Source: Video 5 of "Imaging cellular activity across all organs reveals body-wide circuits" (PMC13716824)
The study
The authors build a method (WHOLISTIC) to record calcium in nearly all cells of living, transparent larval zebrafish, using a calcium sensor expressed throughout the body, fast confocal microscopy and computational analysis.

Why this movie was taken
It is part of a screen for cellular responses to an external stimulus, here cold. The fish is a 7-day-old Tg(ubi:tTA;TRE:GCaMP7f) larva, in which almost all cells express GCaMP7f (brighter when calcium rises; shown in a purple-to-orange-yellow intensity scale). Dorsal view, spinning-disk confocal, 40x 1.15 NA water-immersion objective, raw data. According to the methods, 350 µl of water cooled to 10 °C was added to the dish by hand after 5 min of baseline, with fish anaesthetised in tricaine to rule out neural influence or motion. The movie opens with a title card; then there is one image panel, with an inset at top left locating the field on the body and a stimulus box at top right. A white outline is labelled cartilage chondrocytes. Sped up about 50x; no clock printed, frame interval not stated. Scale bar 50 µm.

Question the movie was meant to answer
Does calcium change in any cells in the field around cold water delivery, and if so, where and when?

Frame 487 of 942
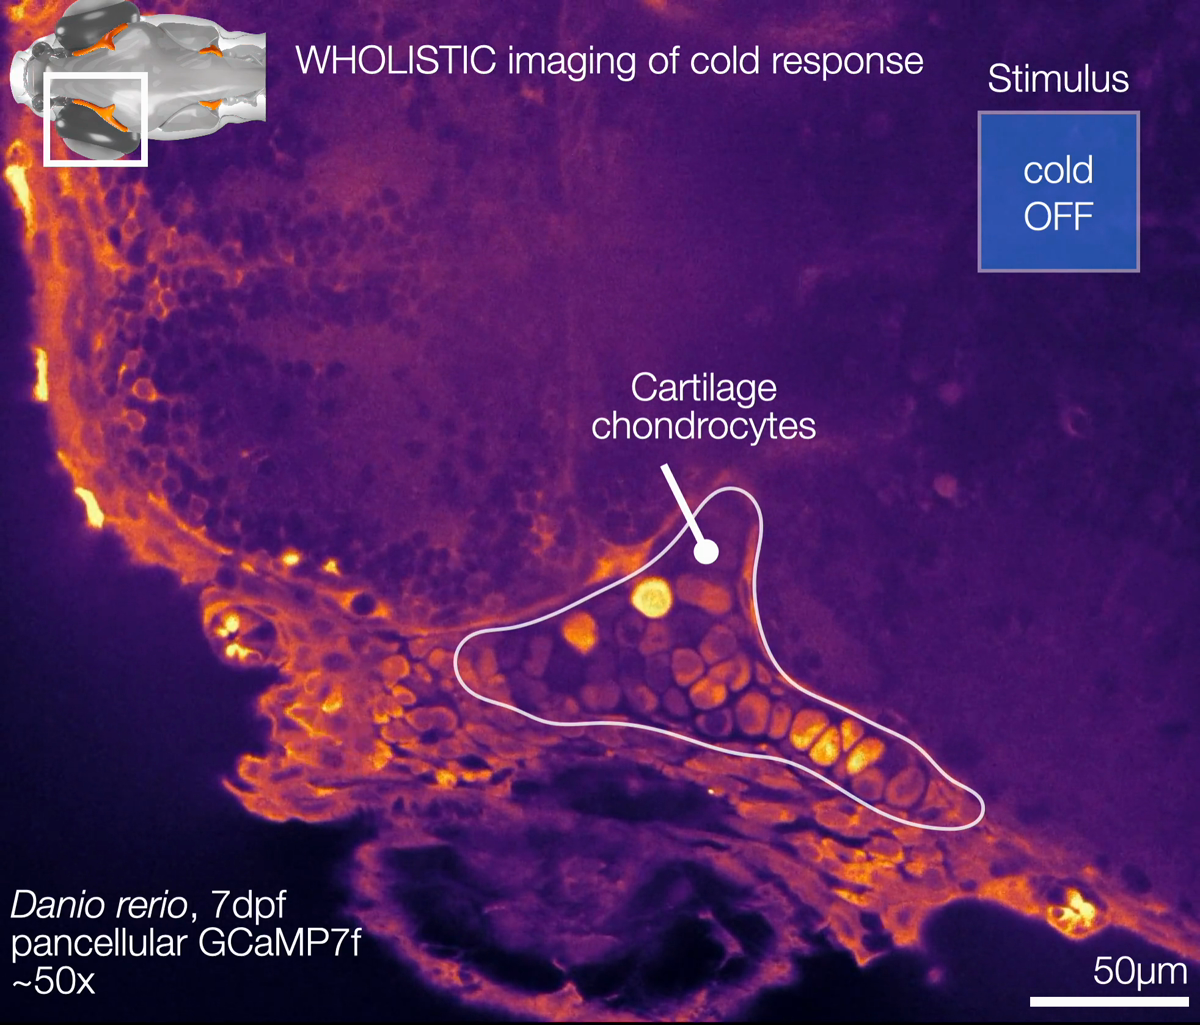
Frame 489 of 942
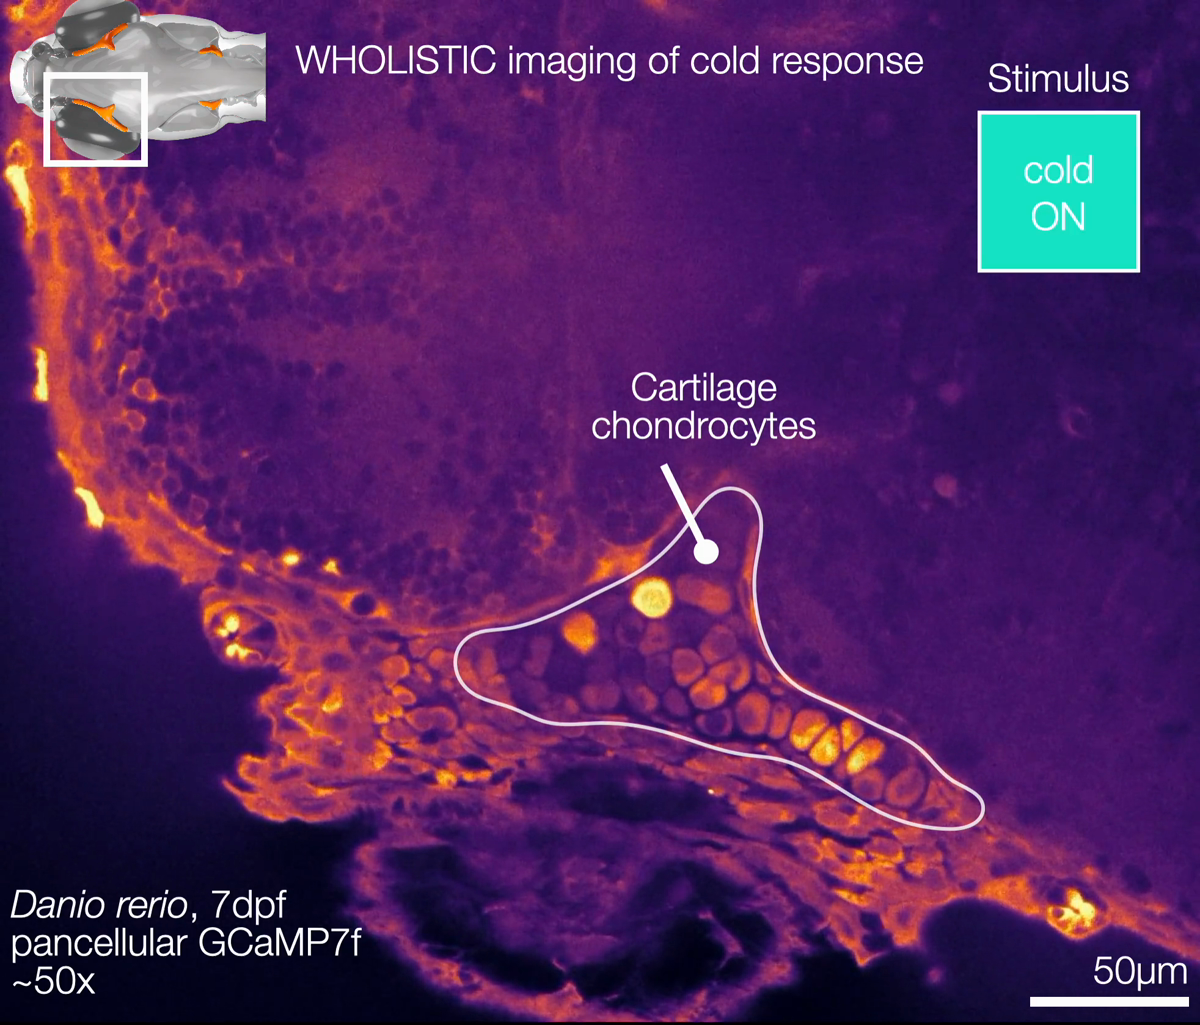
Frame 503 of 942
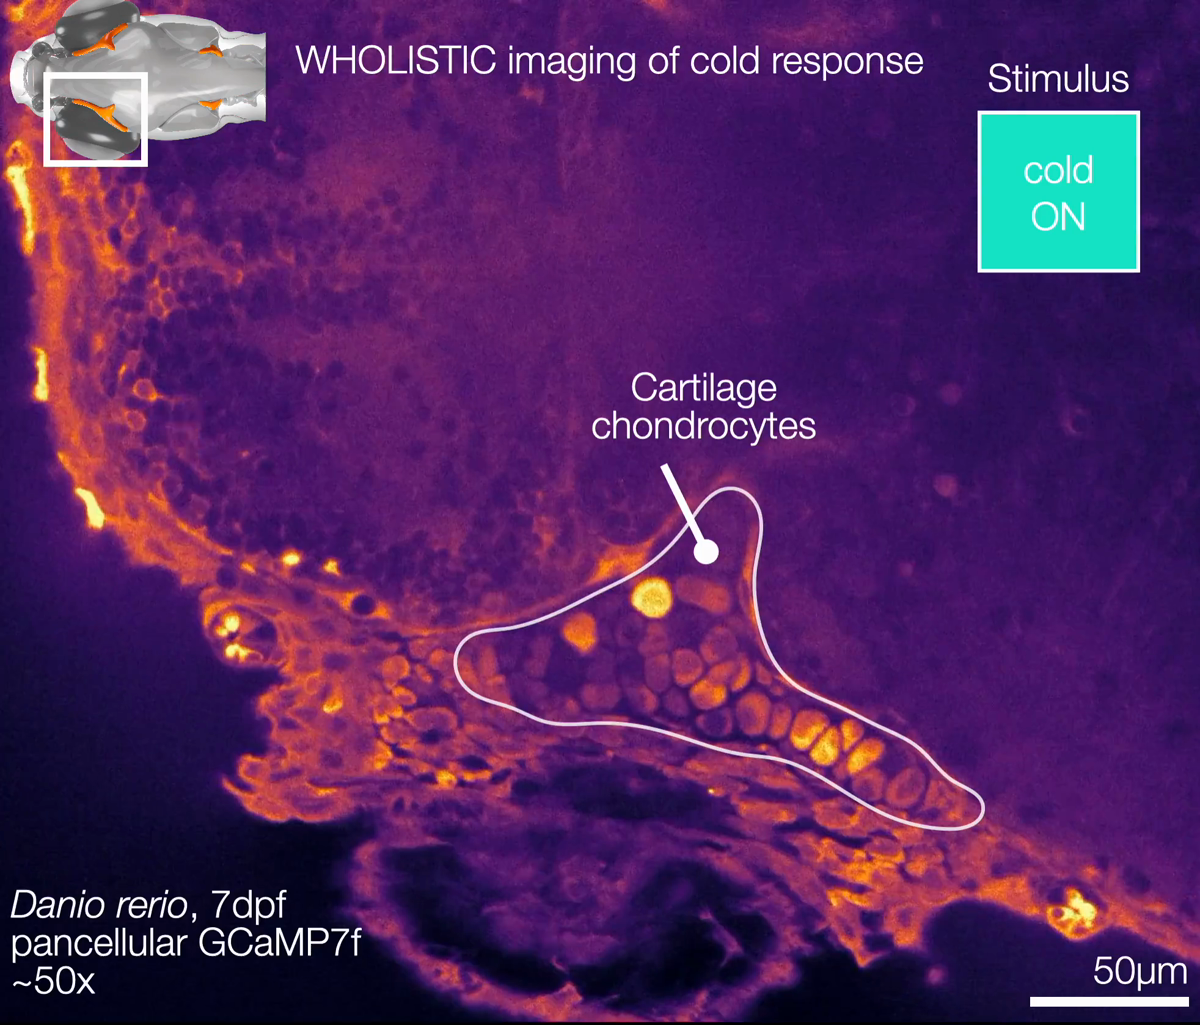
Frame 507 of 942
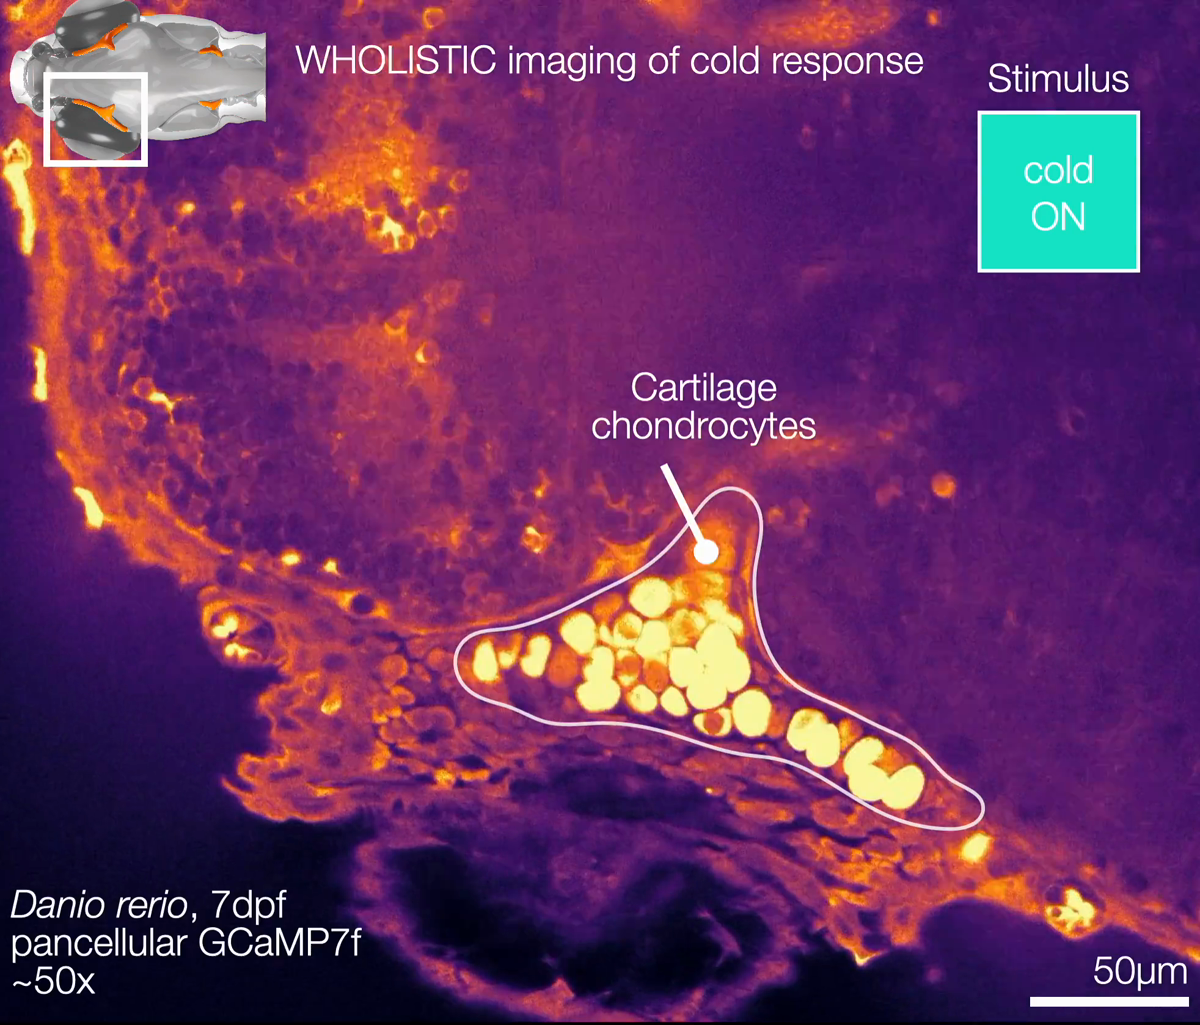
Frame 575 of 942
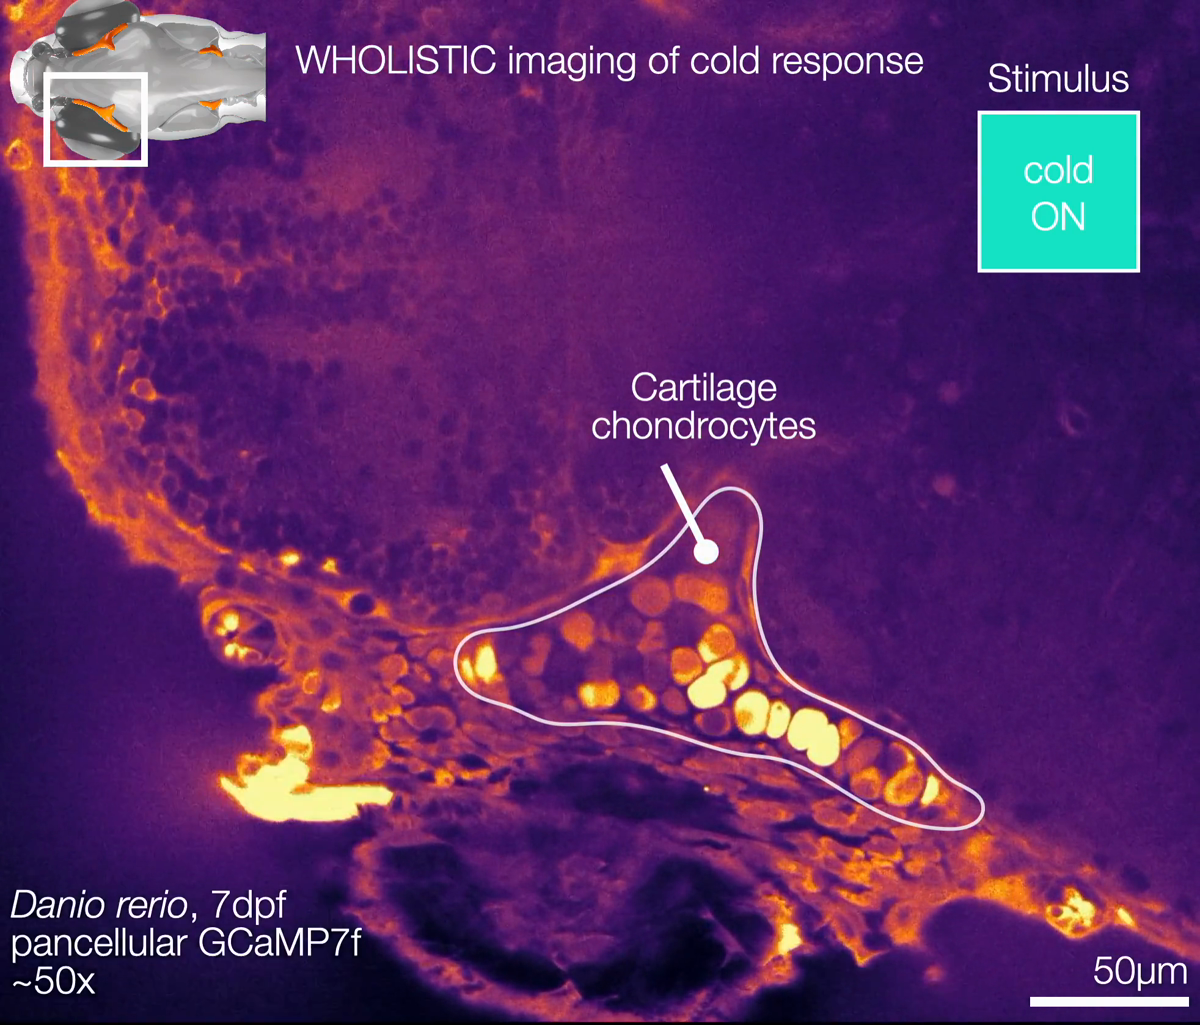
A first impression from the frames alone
Most chondrocytes raise calcium almost together, after a silent lag following cold delivery. The cold marker is on by frame 489. The chondrocytes show no coordinated change through frame 503, and most are at display saturation by frame 507, including cells that were barely visible at rest. Skin and central neuromast cells barely change in the same image, so a general sensor, lamp or temperature artefact is unlikely. The lag is roughly 25-30 s if playback is 30 frames per second at about 50x. Heat conduction across this tissue should be much faster, so the lag points to bath mixing, a threshold, or an intermediate trigger. An all-or-none, tissue-specific response in cells usually seen as structural is the most striking event in the movie. Direct cold sensing is an inference.

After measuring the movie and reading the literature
Cold water sets off calcium in cartilage cells
In one anaesthetised fish larva given cold water, 33 of 36 measured cartilage-cell regions raised calcium within one movie image, as the paper itself reports, but the brain brightened too, the tissue shifted in the same image, and the apparent delay may only be an early on-screen label.

What could not be tested comes first: this movie has no temperature trace, no room-temperature trial and no channel block, and no other movie shows this cartilage under cold. Cause rests on the authors' data, and mechanism is open.

The event is real in this one fish. Between source images 503 and 507, 33 of 36 cartilage regions rise, and the count is unchanged after allowing for tissue motion; none had risen at 503. Nearby skin barely changes and cells decay at different rates, which argues against a lamp or focus artefact. The response is graded: three regions hardly respond, and only 18 of 48 seeds of an earlier segmentation reach near-saturation. A relay between cells could hide inside one interval.

Two parts of the first reading need correcting. First, the silent lag. The marker leads by 15 or 30 s, depending on an unknown frame rate. It is not quite silent, because right-hand brain brightens slightly at 503, and tissue deforms by about 1-2 pixels in five of six windows at 507. The authors place the quiet image at -3 s and the bright one at +3 s. An early label is the simplest inference, but late mixing cannot be excluded, and similar shifts recur later with no marked delivery.

Second, tissue specificity. Forebrain rises from 74.5 to 113 in the same image. A brain calcium surge on cooling is known in larval zebrafish, so this is expected, but cartilage is not the only responder, and tricaine did not keep the brain silent.

The paper already reports the result, in abstract, text and supplement, with col2a1 identification. At review the authors added the control the first reader wanted: 2 of 2 fish gave little or no response to room-temperature water and then responded to cold, beside 6 others. That supports cold as the cause; two control fish is few. TRPM8 in human chondrocytes and TRPM8-independent cold calcium in platelets are leads only.

One leftover is undescribed in the passages I read. Brain brightens again at 671 with a tissue shift, and at 675 eight of 36 regions step up without a new marker; but the brain rise at 595 has none of 36. Two of three events in one fish is weak support for a whole-body trigger, and an unmarked disturbance would explain it as well. Faster imaging with a thermocouple, and isolated cartilage, would decide.

Verdict: an already published finding, confirmed here in one fish, with a probable label offset and overstated specificity.

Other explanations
1. Mechanical trigger. For: local shift at 507 and again at 675, when chondrocytes also step; the authors say chondrocytes have been reported mechanically sensitive. Against: room-temperature water gave little response in 2 of 2 fish; the 599 and 615 shifts (1.03-1.17 px) bring no group response (0 of 36 regions at 599 and 603 after motion correction). Only two control fish, and cold-specific twitching or contraction is not controlled. About 0.12.

2. Secondary to a brain or systemic event. For: brain rises with it, and part of the brain one image earlier; a second unmarked brain rise at 671 is followed at 675 by 8 of 36 regions. Against: the brain rise at 595 has 0 of 36; tricaine was present; both tissues may respond to cold in parallel. About 0.15.

3. Real lag from mixing, threshold or an intermediate. For: marker at 489. Against: -3/+3 s panel; movement at 507. Mixing cannot be told from a late delivery here. About 0.3.

4. Lamp, focus or sensor-temperature artefact. For: shift, and diffuse field-wide brain rise, part of which may be scattered light. Against: neighbouring skin hardly changes; motion-corrected count is unchanged; cells decay at different rates. Below 0.03.

5. Osmotic or tricaine dilution. For: the added water is described only as 'fish water' and its tricaine content is not stated in the passage read. Against: the room-temperature control. About 0.05.

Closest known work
PMC13716824 (source; opened, passages): nearest and the same result, with 8 fish and a control. Left over: label lag, concurrent brain rise, tissue shift, and a small second event, in one fish.

PMC8996001 (opened, passages): gradual cooling of larval zebrafish gives a calcium surge in pretectum and hindbrain. Same kind of brain effect; slow cooling, no cartilage. This makes the brain rise here expected.

PMC10298562 (opened, passages): human osteoarthritic chondrocytes express TRPM8; menthol changes gene expression. A candidate channel; no cooling or fast calcium in the passages read.

PMC10370076 (opened, passages): cooling raises platelet calcium from internal stores without TRPM8, threshold near 23 °C. A different cell.

PMC12340072 (not opened; abstract opening only): cold exposure and cartilage gene expression.

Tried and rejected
The 501 step as a splice or the instant of delivery: rejected, it fits a keyframe (251, 501, 751). Motion as the source of the chondrocyte steps: rejected for 507 (33 of 36) and for 675 (8 of 36) by a +-4 px search. Whole-field movement at 507: rejected, right-hand skin is still (0.07 px). A completely silent interval up to 507: rejected, right brain moves at 503. A wave across the cartilage: cannot be tested, most regions rise in one source interval. Absolute time from the typical 0.3 Hz volume rate: inconclusive. Same cells in Videos 1 and 2: not resolvable. Fast cold-evoked calcium in chondrocytes in earlier open papers: none found in 8 searches, which match titles and abstracts only. A first outline mask failed and was replaced by a hand-drawn polygon.

